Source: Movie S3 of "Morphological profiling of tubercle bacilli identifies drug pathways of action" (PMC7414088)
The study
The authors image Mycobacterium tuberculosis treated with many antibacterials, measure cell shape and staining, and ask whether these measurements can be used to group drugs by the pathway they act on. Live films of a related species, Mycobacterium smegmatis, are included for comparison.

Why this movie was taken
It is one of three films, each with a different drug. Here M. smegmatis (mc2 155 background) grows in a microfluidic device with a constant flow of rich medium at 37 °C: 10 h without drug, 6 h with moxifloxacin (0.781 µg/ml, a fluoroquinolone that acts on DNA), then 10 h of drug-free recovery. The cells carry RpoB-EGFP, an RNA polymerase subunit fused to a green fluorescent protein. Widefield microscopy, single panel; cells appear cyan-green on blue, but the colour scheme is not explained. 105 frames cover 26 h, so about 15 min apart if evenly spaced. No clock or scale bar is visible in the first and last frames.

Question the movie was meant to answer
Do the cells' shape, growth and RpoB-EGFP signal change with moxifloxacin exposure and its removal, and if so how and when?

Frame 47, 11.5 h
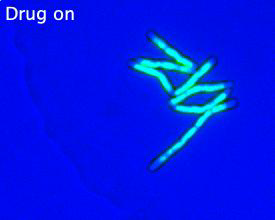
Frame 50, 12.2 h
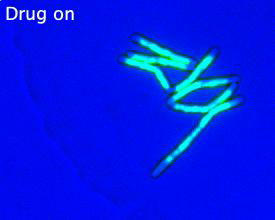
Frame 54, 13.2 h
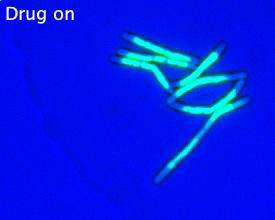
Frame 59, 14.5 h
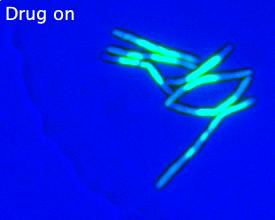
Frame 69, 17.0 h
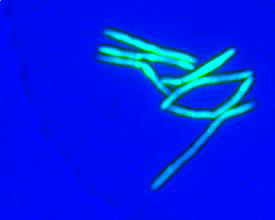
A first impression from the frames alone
Pole inheritance may predict which sister splits its polymerase mass and which disperses first. Tracing hinges back, the second outer daughter, kinked cell and lower curved cell each carry the pole made at the 5.5-6.0 h divisions. Their sisters carry older poles, from the founder or from the founder's division. In all three pairs the sister with the younger inherited pole shows two RpoB-EGFP masses (lasting in two, a transient gap near 14.0 h in the lower curved cell), and the older-pole sister ends with one. The older-pole sister also disperses first in two pairs (about 15.5 vs 16.5 h; about 16 vs after 17 h), while the curved pair roughly ties. Growth and drug response are known to differ with pole age in mycobacteria, but the notes explain the stagger only by replication state. Three pairs could agree by chance, and lineage, birth time and packing are confounded.

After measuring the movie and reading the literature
Pole age does not clearly predict polymerase clumping
In one small colony of bacteria given a DNA-damaging drug, the proposed link between the age of an inherited cell end and how the labelled RNA polymerase clumps is clear in only one of four sister pairs, and a fourth probable pair, missed at first, goes against it.

The proposal is that, under moxifloxacin, the M. smegmatis sister with the younger inherited pole splits its RNA polymerase signal into two masses, while the older-pole sister keeps one and disperses first. The tests this needs most, a replication marker and more colonies, cannot be run on this film, and the tests that can be run mostly weaken it.

The pole assignment itself holds. At full frame rate the second outer, kinked and lower curved cells carry the younger poles. Overlapping tips leave some partners uncertain.

The mass rule is clear in one of four pairs. Along-cell profiles show a deep, lasting gap in the second outer daughter and none in its sister. The kinked cell's gap is shallow, and its sister is so clipped by the display that a similar gap could be hidden. The lower curved cell dips only at frames 51 and 57 and lies under another cell.

The fourth pair was overlooked. The long lower cell keeps a brightness step about 79 pixels from its tip for more than 9 h after its signal becomes diffuse, and neighbours' glow is too weak to make it. Diffusing protein should not hold such a step in one cytoplasm, so I infer a septum; the outline shows no notch, so this is unproven. The founder-pole compartment holds two or three masses, the reverse of the rule.

Dispersal order is firmer but still thin. Across nine measurement settings the older-pole cell is earlier in two pairs, by about 0.6-1.0 h and 0.75-1.75 h. The third pair changes sign with the path assigned to the lower curved cell, and if partners were swapped one pair would run the other way. The fourth cannot be timed. Even three agreeing pairs would arise by chance one time in four, two-sided.

A simpler account exists for mass number. In this species nalidixic acid, a related drug, compacts the chromosome into one cluster if replication was under half done and two if more (PMC6761567). Sisters can differ in replication timing because birth size and growth differ with pole age (PMC5871693), so an indirect link remains possible. Neither the replication stage nor any cause was tested here, and that study does not explain the later dispersal.

The source paper cites the movie as an example of strong drug effects; I found no lineage analysis in the passages read. Its other movies use other drugs.

One- and two-mass cells are seen in this colony; prediction by pole age is not supported.

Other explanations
1) Pole inheritance directly sets mass number and dispersal. For: pair 1 clear, pair 2 weak; older-pole cell first in 2 of 3 timed pairs robustly. Against: pair 4 reversed, pair 3 not sustained, dispersal order in pair 3 depends on cell path and reverses in one pair if partners are swapped. Even 3/3 would give two-sided p=0.25, 3/4 gives 0.625. Likelihood about 0.08.
2) Display clipping hides gaps in bright cells. For: a kinked-cell gap vanishes if brightness is 1.17-1.37 times higher; the diagonal cell is later 1.14 times brighter by median and at least 1.23 times at the 90th percentile. Against: pair 1 would need 1.42-1.95 times, the uppermost cell is 1.32 times brighter. About 0.4 for pair 2.
3) Overlap and bleed-through. The lower curved cell lies under another cell's arm; the upper-left cells lie side by side. About 0.6 for pair 3.
4) Dispersal times depend on total RpoB and clipped plateaus. Two absolute thresholds keep pairs 1 and 2 in order (0.5-0.88 h) but give -0.12 and 0.12 h for pair 3. About 0.3 as a contributor.
5) The long cell is one undivided filament. For: no notch in the outline. Against: a step fixed for 9.5 h in dispersed signal. About 0.15; pair 4 would then disappear.

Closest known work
Nearest, PMC6761567 (opened): M. smegmatis in microfluidics with nalidixic acid; one or two compact nucleoid clusters depending on replication being under or over half done. Same: species, method, drug class, one-versus-two outcome. Differs: HupB-EGFP not RpoB, growth arrest, reversible, no dispersal under nalidixic acid, no pole-age test in the passages read. Left as new: only the RpoB-EGFP readout under moxifloxacin and a dispersal stagger within two sister pairs.
PMC5871693 (opened): review; old-pole sisters are larger and faster growing and differ in drug sensitivity. Same: pole age linked to cell-cycle timing. Differs: cell-wall drugs and rifampicin; no polymerase masses in the passages read.
PMC6978421, PMC9678360, PMC6181997 (abstracts only): polar growth asymmetry; LamA; RpoB and rifampicin tolerance.
PMC12462666 (abstract only): ciprofloxacin causes stepwise DNA compaction in E. coli.

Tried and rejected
Late dispersed brightness to decide which arm belongs to the long cell: both arms similarly bright, unresolved. Lower curved cell traced along both arms: no lasting gap on either, and dispersal order flips between them. Blue channel to look for a septum: no visible notch. Dispersal of the long cell's upper part: clipped and merged with the crossing, cannot be timed. Tests that cannot be run here: replication stage, more moxifloxacin colonies, unclipped images.

